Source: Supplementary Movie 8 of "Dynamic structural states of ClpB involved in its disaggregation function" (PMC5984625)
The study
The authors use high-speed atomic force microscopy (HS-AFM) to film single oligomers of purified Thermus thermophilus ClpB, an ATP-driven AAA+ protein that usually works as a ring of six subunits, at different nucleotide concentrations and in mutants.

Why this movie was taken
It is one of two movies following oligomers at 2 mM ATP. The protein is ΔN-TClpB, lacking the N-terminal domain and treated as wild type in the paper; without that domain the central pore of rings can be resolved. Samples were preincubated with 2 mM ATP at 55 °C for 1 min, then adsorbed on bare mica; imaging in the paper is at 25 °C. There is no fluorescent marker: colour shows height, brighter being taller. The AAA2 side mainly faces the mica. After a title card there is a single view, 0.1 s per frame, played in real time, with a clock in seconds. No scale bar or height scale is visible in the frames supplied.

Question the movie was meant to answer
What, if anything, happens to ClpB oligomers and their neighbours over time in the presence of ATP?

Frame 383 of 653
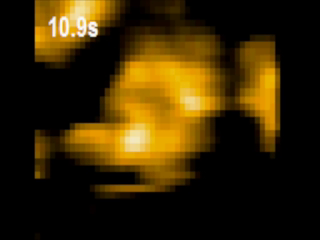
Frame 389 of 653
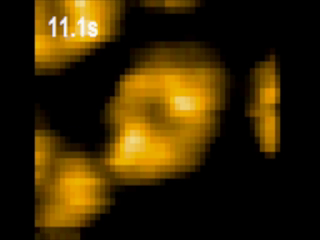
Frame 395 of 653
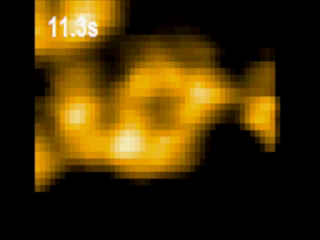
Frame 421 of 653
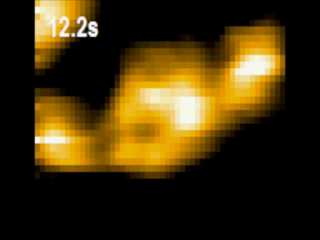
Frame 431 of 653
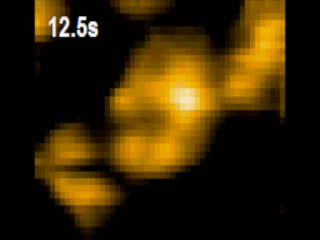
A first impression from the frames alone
A ClpB ring opens, runs for about 5 s as a smaller closed ring beside a separate mass, then regains full size in the frame in which the mass disappears. Seen: the ring is full-sized up to 10.6 s and gapped at 10.8 s by the notes. At 10.9 s an arm extends from it. By 11.1 s a distinctly smaller ring with a small resolved pore sits next to a separate mass. The small form recurs at 11.8, 13.6, 14.7 and 15.5 s. At 16.1 s the oligomer spreads open, and at 16.2 s a wide closed ring stands where the mass is no longer present. It is still wide at 16.6 to 19.9 s. Established: ClpB-family hexamers exchange subunits in bulk. Inference: one or two subunits leave and one or two return, so a sub-hexameric ring can close and survive for seconds as an exchange intermediate. The start and end of the small state both coincide with the mass appearing and vanishing, which compaction by tilting alone does not predict.

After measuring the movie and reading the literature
A ClpB ring shrinks, then regains full size
In one atomic-force movie of a heat-shock protein ring, the ring opens, spends about five seconds mostly as a smaller ring with a tighter hole beside material from next door, and then returns to full size within about 0.2 seconds; how many subunits it held while small was not counted.

What was not shown comes first. Subunits were not counted, the mass beside the ring was not traced, and the volume test came out weaker than subunit loss requires. The event was seen once.

ClpB works as a six-membered ring powered by ATP. In this movie one ring, full-sized for ten seconds, opens at 10.8 s, is caught in two streaked frames, and by 11.1 s is distinctly smaller. Until about 16 s it appears as a small ring with an enclosed pore in 31 of 49 frames; in the other 18 it is gapped, poreless, fused with material at lower left, or badly segmented. It spreads at 16.1 s and is full-sized by 16.3 s.

The size change is real. Pore-to-crest distance goes 4.49, 3.37, 4.70 nm and footprint 206, 159, 215 nm2. None of four testable rings shows a comparable sustained drop: lowest running medians 0.88-0.98, against 0.74 here. Only one of these was at the same ATP level, and comparison with each ring's own median would miss a ring distorted throughout. Movie 7, the other shuffling movie, could not be tested.

The cause is open. A shorter circumference with a similar wall (2.56, 2.35, 2.24 nm, widely scattered) is what losing one or two subunits should give. But volume fell only 10-15%, and had drifted by about 30% at constant footprint near 7.9 s. The small ring is also taller on average, so six subunits packed tighter remain a serious rival. Streaks at both ends, and neighbours entering on both sides, keep a tip or scan effect possible.

The mass may be the left neighbour or part of it. The neighbour's strip empties at 10.9 s and is strongest at 16.2 s, when the mass is gone; yet it refills at 11.3-11.5 s with the mass still there, and its upper part is often empty later as well. Neighbour and lost subunit cannot be told apart, and the frame edge prevents a mass balance.

The source paper labels this movie subunit shuffling and reports reshuffling in one sentence. The passages and figures I opened (Figs 1, 2 and 5, Supplementary Fig. 6) give no size, lifetime or subunit number for it. My searches found no other paper describing it. What remains new is one measured small-ring phase, worth repeating with subunits that can be counted.

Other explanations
1. Compaction without subunit loss (six subunits packed tighter and taller, or tilted): about 0.36. For: volume falls only 10-15%; mean height 0.47 against 0.41-0.44; two tall spots face each other by eye, as in the twisted-half-spiral form. Against: the radius change is larger than any sustained one in 4 testable rings. That argument is weak, because each ring was compared with its own median, and a ring distorted throughout (as expected at 10 uM ATP, Fig. 2d) would hide the effect.

2. Tip or scan artefact (pushing, blunter tip, scan-size change): about 0.12. For: streaks at 10.9-11.0 and 16.0-16.1 s; neighbours on both sides come into view as the ring shrinks, as lower magnification would give. Against: median wall does not shrink to 0.75, though its spread is wide; the change reverses. The constant pixel grid does not exclude it. The tip may also have triggered a real break.

3. Replacement by another oligomer: about 0.02. The ring stays central through successive frames.

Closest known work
Nearest, opened: PMC5984625, the source. Same: reshuffling between oligomers is claimed from this very movie; pentamers by mass spectrometry; open oligomers of 3-8 protomers. Left as new: only the measured small-ring phase, with its size and roughly 5-s duration, in one ring.

PMC8376356, opened by keyword: 3D models from the same HS-AFM images, described as hexamers; no hit for pentamer, exchange, shuffling or dissociation.

PMC5684232, opened by keyword: HS-AFM of proteasome alpha7 rings, with repeated binding of an alpha6 subunit and double rings parting and restacking. Same method; different protein; no small-ring phase in the passages read.

PMC11957059, abstract only: KaiC-CI hexamers shuffle by breaking into two oligomers, in bulk.

Bulk ClpB exchange (source refs 22 and 38) was not opened.

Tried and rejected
Heavy-blur watershed split the ring in two; its volumes are not used. The pore-seeded watershed outlines clean rings but fails in merged frames, hence the filter in a check, which leaves out 18 of 49 frames and favours larger areas.

Mass balance: left material rose by about 81 units (184 to 265) while the ring lost about 74, an apparent match; but on recovery the ring gained about 118 while the left lost only about 35, and the left material is cut by the frame edge. Not evidence either way.

Edge strips: read in my first draft as the neighbour vanishing with the mass; on rechecking, the strip refills at 11.3-11.5 s and the upper strip is also often empty after 16.3 s, so that reading is withdrawn as a firm claim.

Subunit counting by height peaks was not attempted (resolution). Near-white pixels are about 0.2% in the window. The first cross-movie comparison crashed and was rerun. Scale bars of the other movies were not calibrated, so those radii are relative only.

